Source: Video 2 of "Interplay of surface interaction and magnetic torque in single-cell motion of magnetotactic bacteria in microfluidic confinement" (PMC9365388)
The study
The authors trap single or few cells of the magnetotactic bacterium Magnetospirillum gryphiswaldense (MSR-1) in closed round PDMS chambers of several sizes, track their swimming with and without an applied magnetic field, and compare the tracks with simulations.

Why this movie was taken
It is the example with a strong field (500 µT, horizontal, north pointing left) in the largest trap, radius 45 µm and about 10 µm high, so motion is nearly in the plane. A companion movie shows the same trap size without a field. The cultures were selected for cells that swim with their magnetic north pole in front. Bright-field, single panel, no fluorescent marker, 40× objective, recorded at 50 frames per second and described as real time. The dark and bright ring is the trap wall. The red dots are not explained in the caption; they are probably the tracked positions of a bacterium. Traps this size could hold up to four bacteria; the number here is not stated. A cell body is typically 3 µm long. No clock or scale bar is printed.

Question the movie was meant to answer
How does a bacterium move inside the trap, in the interior and near the wall, when this field is applied?

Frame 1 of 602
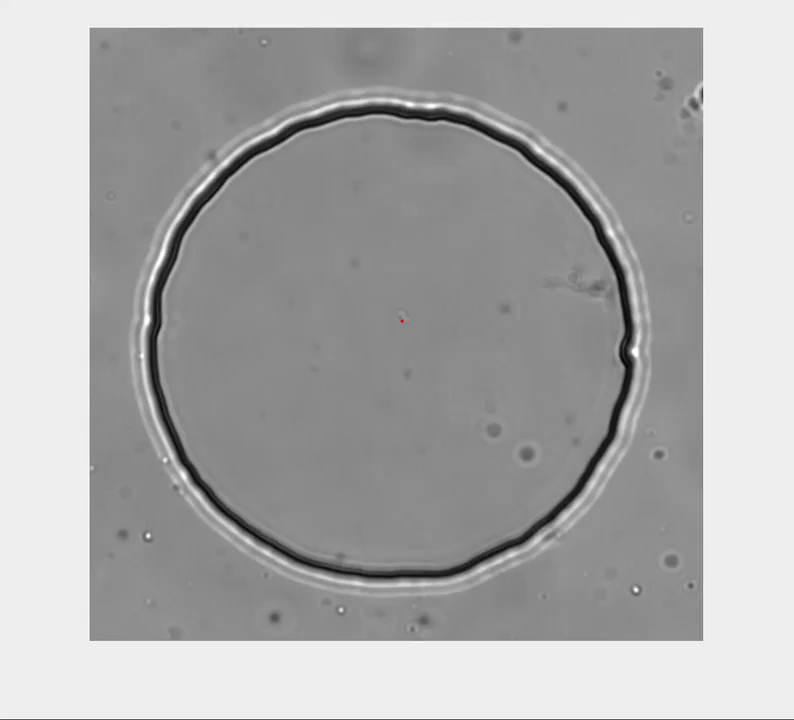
The system is a single swimming cell, *Magnetospirillum gryphiswaldense*, enclosed in a chamber about thirty body lengths across and shallow enough to keep its swimming nearly planar. From other work, MSR-1 is a small helical cell with a flagellum at each pole, whose rotary motors push it forward or, when they switch, backward. Inside, a chain of membrane-bound magnetite crystals, the magnetosomes, is anchored along the cell axis and acts as a compass needle. The field pulls on nothing; it only exerts a torque that turns the cell, while the flagella supply the thrust. At 500 µT, the magnetic energy of a typical chain is tens of times the thermal energy, so a free cell selected to swim north-first should head left. The wall will then oppose that heading, and the experiment asks whether the cell stops, slides along the wall or turns back against the magnetic torque.

Now one faint cell lies in the open interior near the trap centre, far from any wall, with the probable tracking mark at its edge. Its low-contrast body seems oblique to the field axis, but it is too indistinct to judge alignment. One frame cannot reveal swimming direction, speed or leading pole, and the other specks cannot yet be called bacteria.

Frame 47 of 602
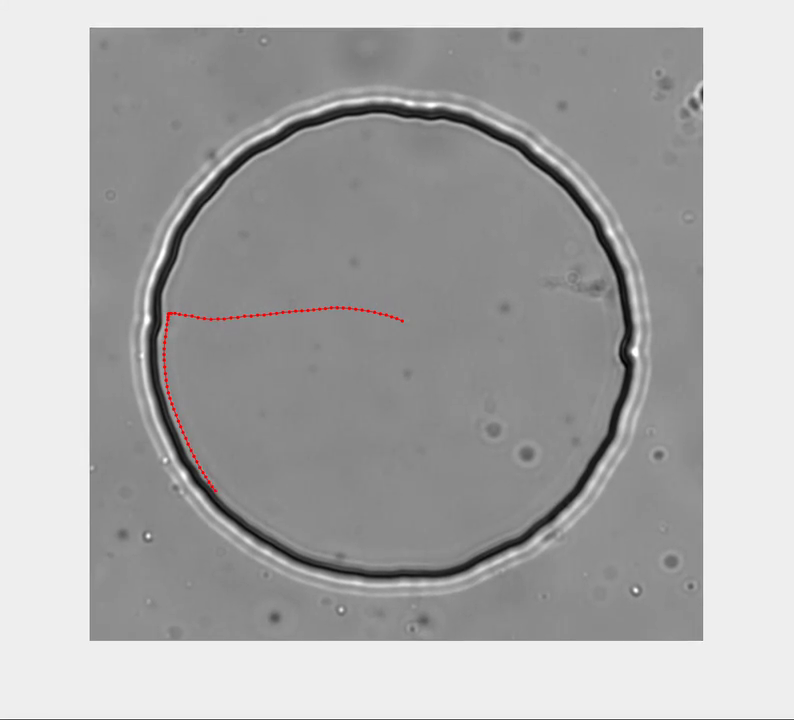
The cell crosses the open interior leftward, as its magnetic compass predicts, then turns sharply at the wall and follows it. The track lengthens with the faint moving body, supporting the reading that the dots mark a bacterium. Its interior path bends gently but stays close to the field axis: magnetic torque biases the heading while flagella supply thrust, with swimming wobble or thermal noise probably causing the bends.

At the wall the dots crowd briefly, so the cell slows while reorienting, then slides downward at roughly its interior speed. Beyond the leftmost part of the trap, the curve carries it back rightward, against the field-preferred direction. If north still leads, wall contact and near-wall hydrodynamics must be outcompeting a magnetic torque that tilts the nose into the wall. Alternatively, the motors reversed and the cell is backing along it, keeping its north pole closer to the field; the body is too faint to tell which pole leads.

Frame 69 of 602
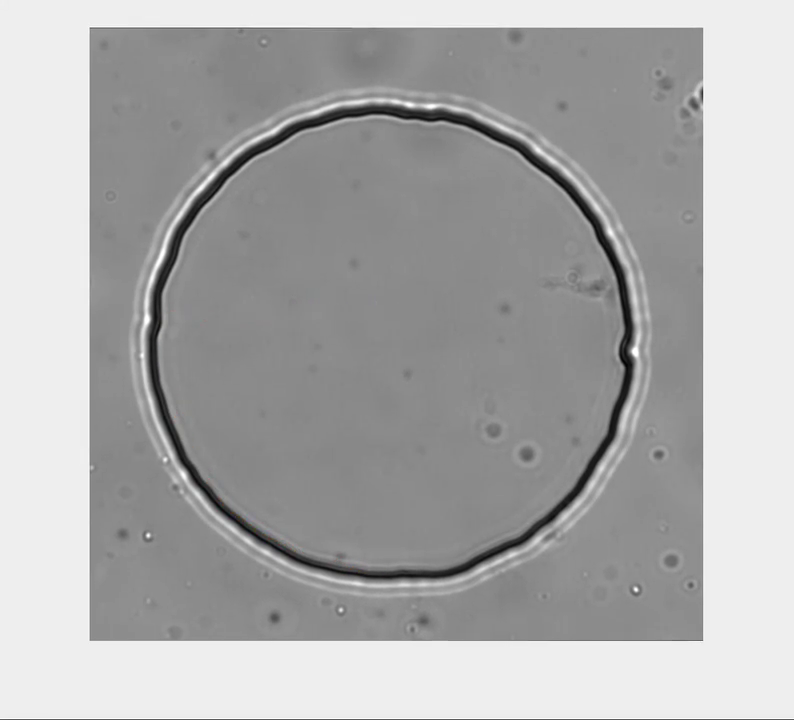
The cell keeps following the curved wall to the bottom of the trap, travelling increasingly against the field-preferred direction at a roughly steady pace, so flagellar thrust is sustained and the magnetic torque has not turned it back. Near the bottom, its path flattens and eases about 1.5 µm off the wall, less than a body length, then bends back outward to reach the wall again.

That return fits a north-leading cell. On this descending stretch the path still tilts outward from the antiparallel direction, so magnetic torque should swing the nose toward the wall, not into the interior. Hydrodynamic attraction to the wall, or a detour around the stationary speck beside the path, could add to it. Backing after a motor reversal is not excluded, but nothing here requires it, and other work by the same group describes reversals as rare in confined MSR-1 and not induced by wall collisions (PMC12045620).

The track then blinks out, but a faint moving body still fits the same sliding path at the bottom wall. The gap is therefore probably a tracking lapse against the dark wall edge rather than a stop. The leading pole remains unresolved.

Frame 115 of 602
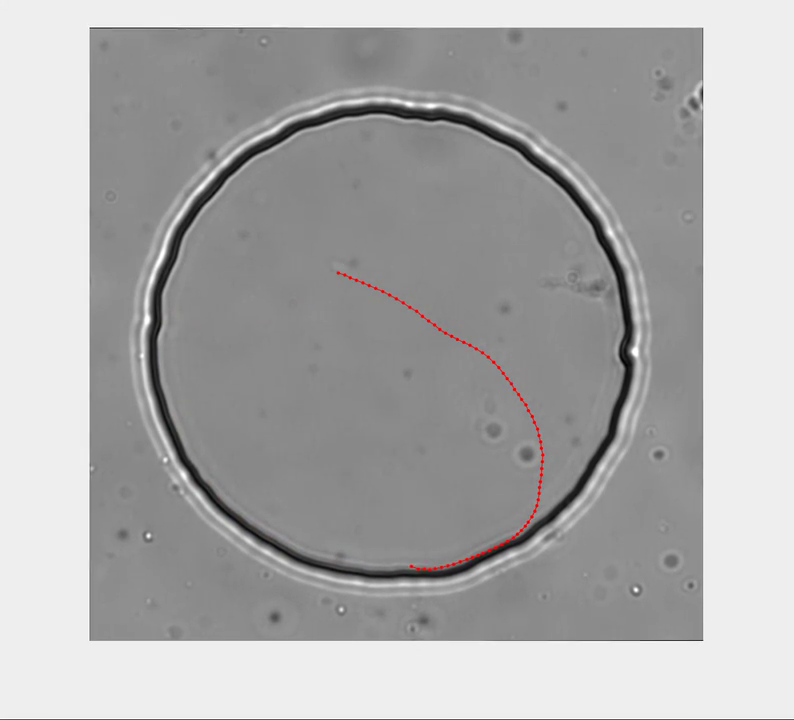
The cell makes a magnetic U-turn: it swims along the bottom wall against its preferred direction, detaches at the lower right and curves through the interior until it again heads mostly left, toward field north. The faint body bridges the brief gap in the track, so this is the same cell and it did not stop.

While the cell is on the wall, contact and near-wall hydrodynamics probably resist the magnetic torque. Once its nose tips inward, the torque on the magnetosome chain can rotate it, while steady flagellar thrust spreads that rotation into a wide arc. Rotational drag on body and flagella limits how fast it turns. The rotation peaks near 2.7 rad/s, if track points are taken at 50 per second, when the cell lies roughly crosswise to the field. That is close to the 3 rad/s I estimate from the mean magnetic moment and body drag measured for this species (PMC5472611). The final heading is still oblique to the field.

The continuous arc, without a cusp or pause, favours a north-leading cell and weakens the motor-reversal alternative, since a backing cell would have had its north pole already facing left. The wall's uneven contour may have helped release it, but that is a guess.

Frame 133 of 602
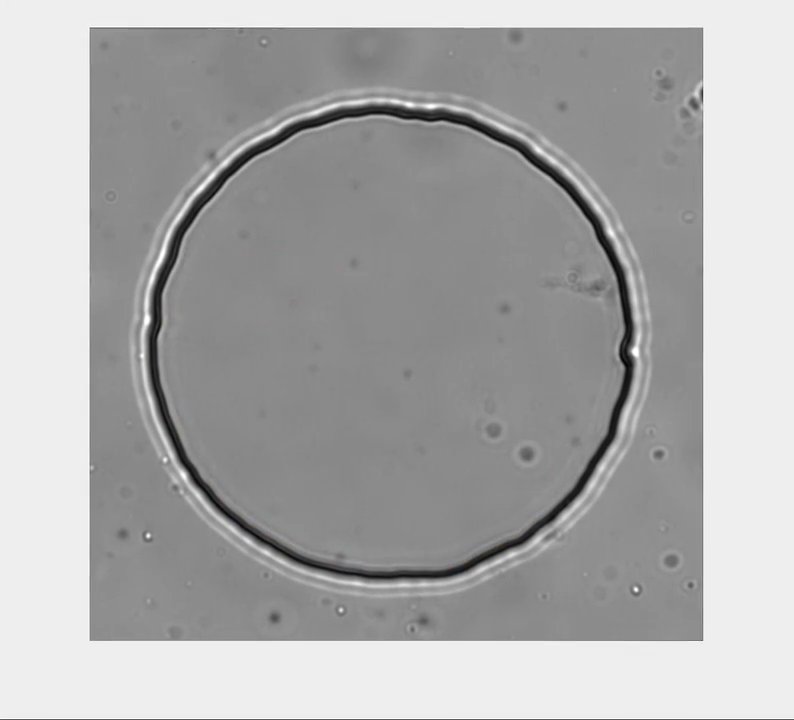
The cell finishes its magnetic realignment: its oblique path bends through a shallow curve into an almost straight leftward run along the field, ending at the upper-left wall. This fits magnetic torque, which weakens as the magnetosome chain nears alignment, so the last correction is gentle while the flagella keep pushing. The evenly spaced track points through the interior indicate steady thrust and no pause or reversal, strengthening the north-leading reading of the U-turn. A smooth bend alone could also come from swimming noise, but its settling on the field axis favours the magnetic explanation.

Progress slows for only a few frames at the wall, probably because the wall blocks forward motion while the torque holds the nose toward it. The track then disappears, but the faint body is already moving down along the wall. This is the direction simple geometry favours, because the cell arrived above the trap's most north-facing point, where the wall slopes down toward it. The cell is deflected rather than held.

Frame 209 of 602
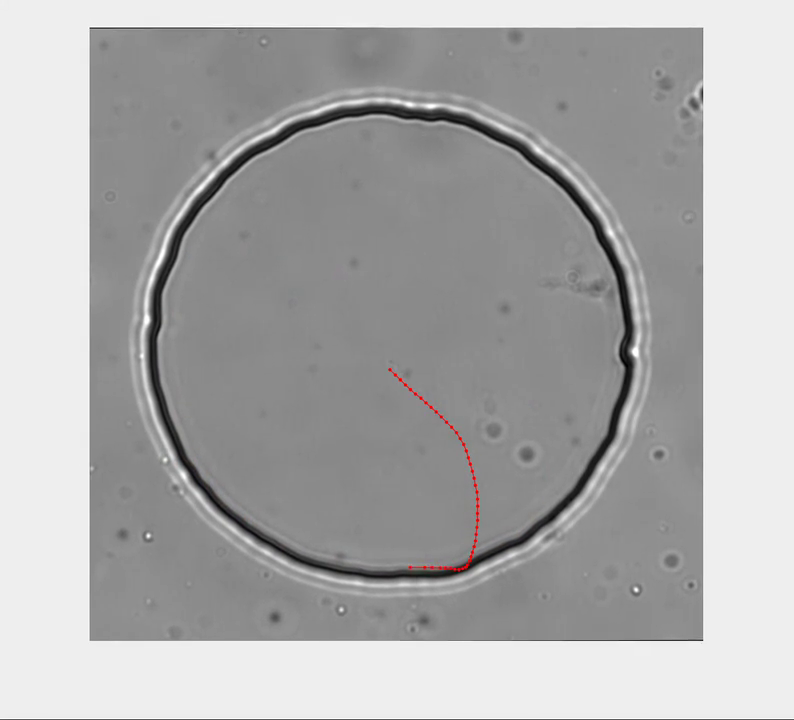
The cell repeats its wall-guided magnetic loop, which points to a persistent cycle rather than a chance detour. Although the track is missing at first, the faint body can be followed down the wall, past the most north-facing point and on toward the lower left, where tracking resumes. It is therefore the same cell, and it was not held on the field-north side. It slides on to the bottom and then rightward, against its preferred heading. The whole wall passage is continuous at about 55 µm/s, only slightly slower than interior swimming, if track points are taken at 50 per second.

At the lower right, where the wall rises abruptly, the track points crowd and the path swings inward. The cell probably slows as the wall deflects its nose off the antiparallel heading, which is magnetically unstable, and the torque then amplifies the tilt. It leaves the wall almost perpendicular to the field and curves toward field north, reaching mid-trap still oblique. Thrust resumes without retracing, which favours a north-leading cell over a motor reversal, though the leading pole is unseen.

Release in the lower right again supports my guess that wall shape helps, but two loops cannot prove it.

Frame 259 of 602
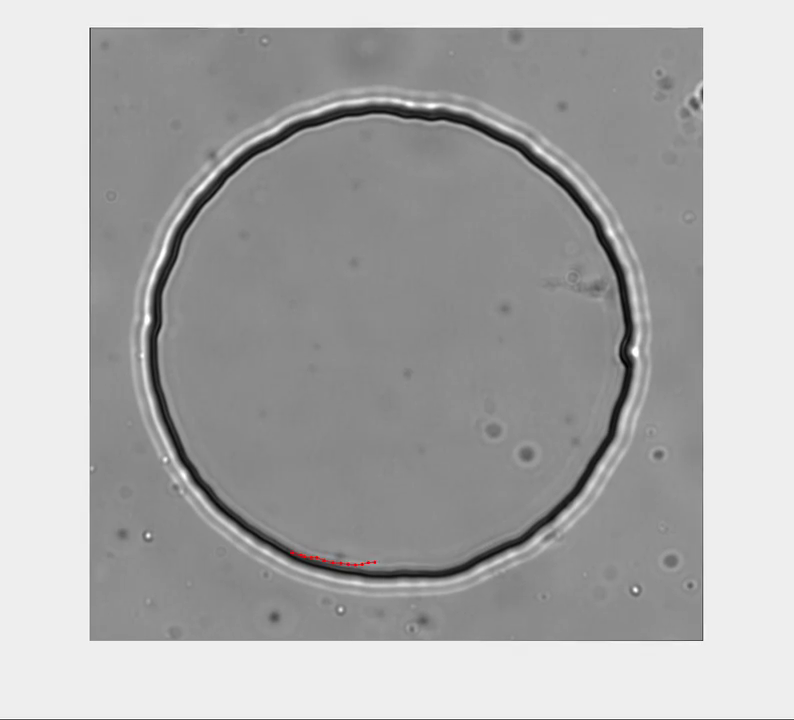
The cell closes its loop and starts another, and this time its turn at the field-north wall is fully tracked. Its last interior arc settles along the field and overshoots slightly downward. It reaches the leftmost wall with that tilt, slows only briefly, turns down without retracing and slides at roughly its interior speed. Thrust therefore continues and the wall does not trap it. The approach angle probably selects the sliding direction, though hydrodynamic bias could contribute.

The track lapses for a few frames, but the slide continues through the lapses without a change of pace, and the same cell then follows the bottom wall rightward, with a slight inward lift at the end of its path.

If north leads, magnetic torque presses the nose into the wall all down the left side. Only past the bottom, where the wall tilts the heading upward, does the torque pull the nose inward. This geometry alone could explain the lower-right releases, so my wall-contour guess is less necessary. The leading pole remains unresolved.

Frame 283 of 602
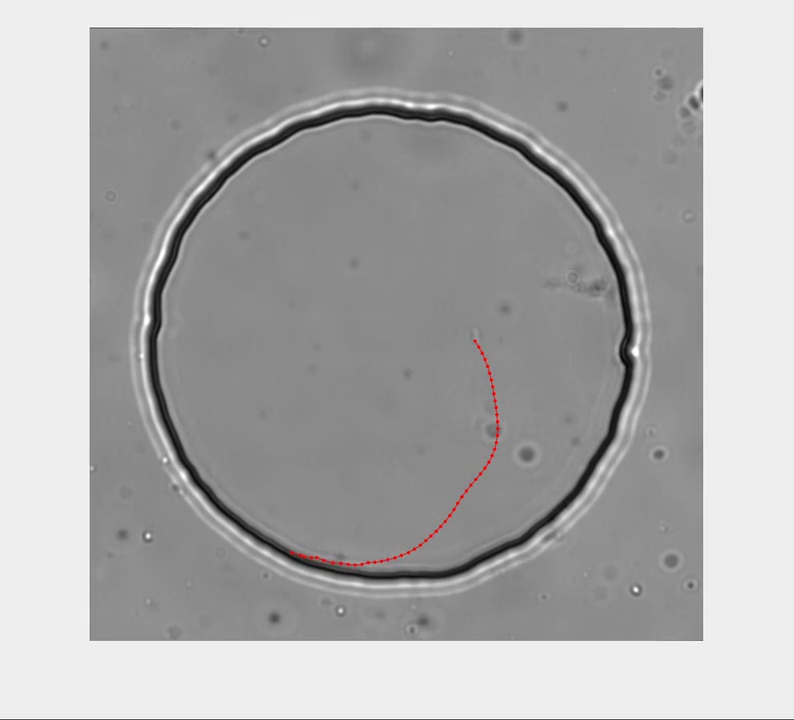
The cell makes another magnetic U-turn, but it leaves the wall earlier, near the bottom of the trap and before the steep rise at the lower right. The slight inward lift in the last note grows smoothly into a full departure, as expected for a north-leading cell: heading against the field is unstable, so magnetic torque amplifies a small inward tilt. This early release further weakens my wall-contour guess.

The turn is uneven. The path bends away from the wall, straightens and briefly kinks back while still oblique, then turns sharply beside a stationary speck until it crosses the field and tilts toward north. Torque peaks perpendicular to the field, so it can explain the sharp phase but not the kink, which needs swimming noise, wobble or drag from the chamber's floor or ceiling. Contact with the speck is possible if it shares the cell's depth.

Evenly spaced points and no cusp indicate steady thrust without reversal. The faint body lies roughly along its path, but its leading pole is still unseen.

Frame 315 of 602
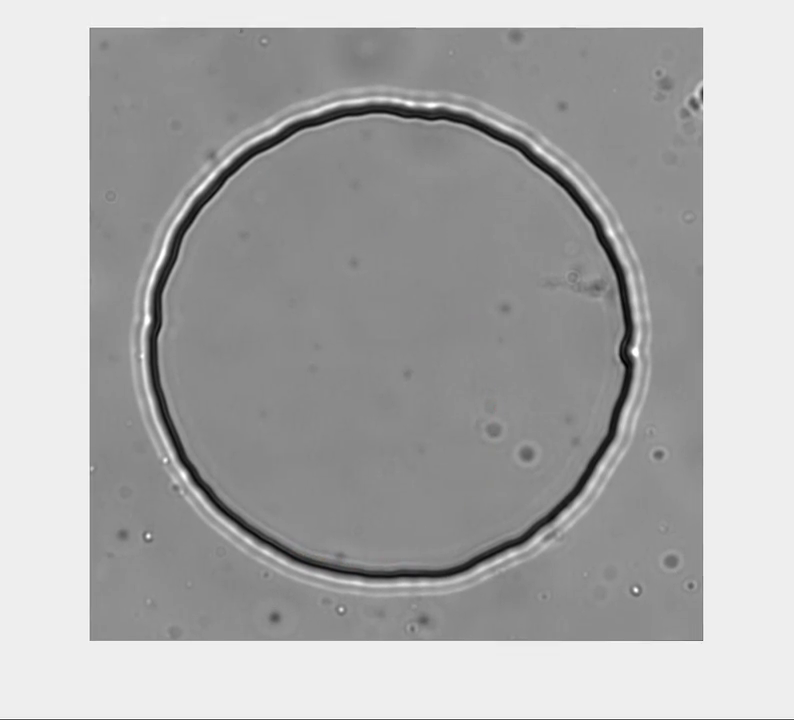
The cell completes its return toward field north, but unevenly. After the U-turn it holds an oblique, almost straight course with a small wobble through much of the upper interior, then bends onto the field axis as it nears the upper-left wall. The track points stay evenly spaced, so flagellar thrust is steady. Magnetic torque should still be strong on that oblique leg, so the delayed alignment suggests that swimming wobble, or drag near the chamber's floor or ceiling, temporarily offset it.

Just before the wall, the path passes the field axis and tilts slightly downward. At this scale viscosity stops rotation almost instantly, so this and the overshoot I noted earlier are not inertial; noise or a near-wall hydrodynamic turn is more likely. The tilt already points the cell along the wall in its usual sliding direction.

The track then disappears, but a faint moving signal keeps going down along the upper-left wall without a visible pause. The cell has begun another slide, again after arriving above the most north-facing point.

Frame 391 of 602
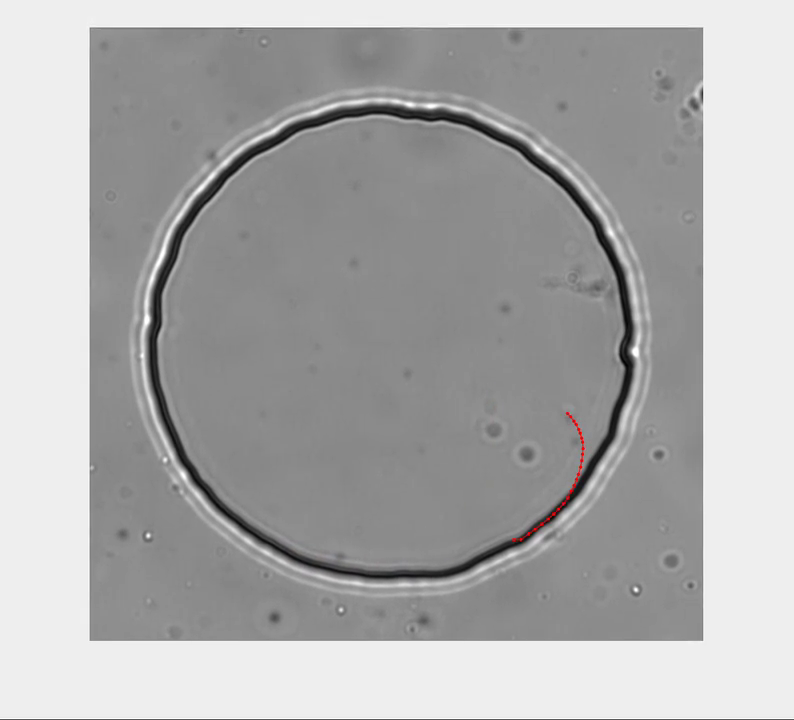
The cell makes another lower-wall passage and magnetic U-turn, this time holding the wall longer. Although mostly untracked, its faint body can be followed from the upper-left wall, past the most north-facing point and around the bottom at a steady 55–60 µm/s, if track points are taken at 50 per second. It covers roughly half the circumference in one slide, so this is the same cell and it is never pinned. It follows the steep lower-right wall well past the last loop's early exit, then peels off and curls until it crosses the field and tilts toward north.

If north leads, torque should already be pulling the nose inward along this rising wall. Its late release suggests that contact or near-wall hydrodynamics can hold the cell for a while, with swimming noise probably setting when it escapes. Exits ranging from near the bottom to well up the rising side fit my geometric explanation better than one releasing wall feature.

Once free, the cell turns smoothly within several body lengths, without the previous kink. Nearly even point spacing and no cusp argue against a motor reversal, though the leading pole remains unseen.

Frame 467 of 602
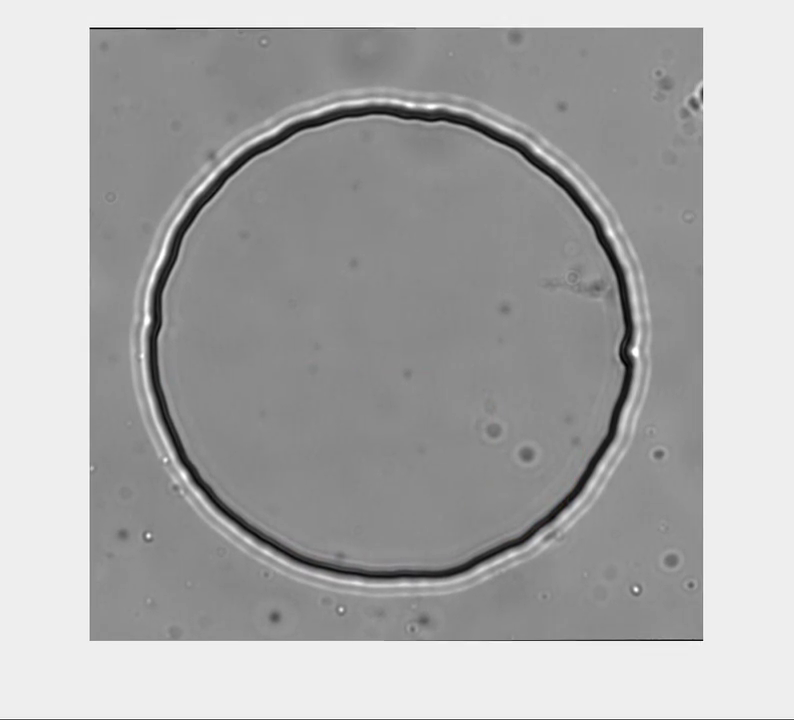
The cell completes the magnetic U-turn, runs along the field axis to the north-facing wall, pauses there and then slides the opposite way, upward. Magnetic torque swings the heading through a smooth arc until the path flattens mid-trap. It then drifts slightly downward past the field axis before levelling out, probably through swimming noise corrected by the torque. Evenly spaced points show steady flagellar thrust without the earlier kink or long oblique leg, so those were probably chance disturbances.

This time the cell meets the wall a little below its leftmost point, almost parallel to the field, and stays within about a body length for roughly 0.2–0.3 s. Thrust then probably drives it squarely into the wall while the torque resists turning. This is the nearest thing to a field-held stall so far, but it does not last. The track vanishes, yet the faint body moves up past the leftmost point and climbs the upper-left wall toward the top at close to its usual sliding speed.

The earlier arrivals, at or above that point, turned down; this one, below it, turns up. Arrival point and wall slope therefore probably choose the side, and a fixed hydrodynamic preference for sliding downward becomes unlikely.

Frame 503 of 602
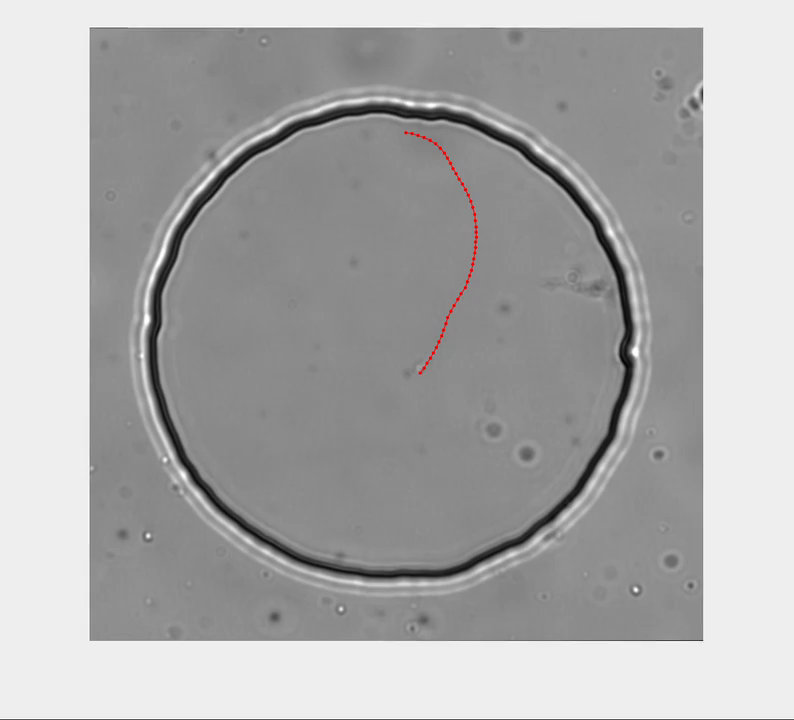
The cell now makes the mirror image of its earlier loops: still sliding up from the north-facing wall, it passes over the top against its preferred heading, turns inward and swims down through the interior until it is tilting toward field north. The slide leads straight into the new track, so this is the same cell, and no second moving cell is apparent. The reversed circulation follows from which side of the north-facing point it was deflected to.

Release near the top fits a magnetic torque that turns the nose inward once the wall no longer blocks it, just past the point where the wall runs parallel to the field. An inward bulge of the wall nearby may have helped. The rotation is uneven: a quick first bend, an oblique leg, a broad turn across the field, then a weaving course still steeply oblique at mid-trap. Torque should be strong there, so wobble or drag near the floor or ceiling probably delays alignment again. Nearly even point spacing and no cusp suggest sustained thrust without reversal.

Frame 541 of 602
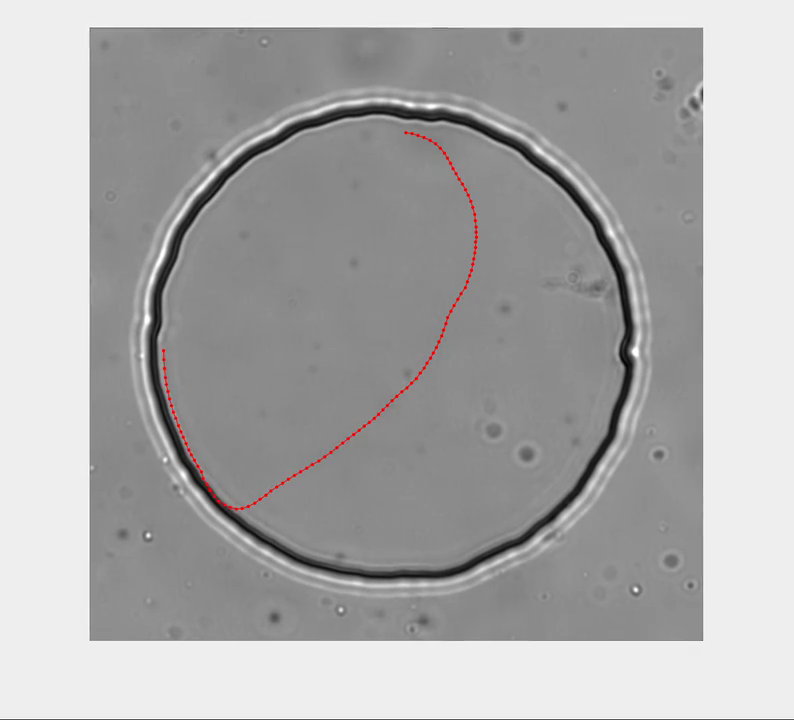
The cell swims to the lower-left wall before its magnetic realignment is complete, then turns up along the wall toward the trap's north-facing point. Its heading swings closer to field north after mid-trap, but it then runs nearly straight and still clearly oblique, about 33° off the field, so wobble, floor or ceiling drag, or a weaker effective torque probably limits the correction.

It meets the wall almost head-on, and the points crowd only slightly as it rounds upward without a cusp, so a motor reversal is not needed. Here the wall slope favours an upward slide, and magnetic torque pulls a north-leading nose the same way.

The cell then slides about as fast as it swam, to about the leftmost point, with no sign yet of stalling. This second upward slide, like the one before it, follows an arrival below the north-facing point, which again argues for wall slope over a fixed sliding direction.

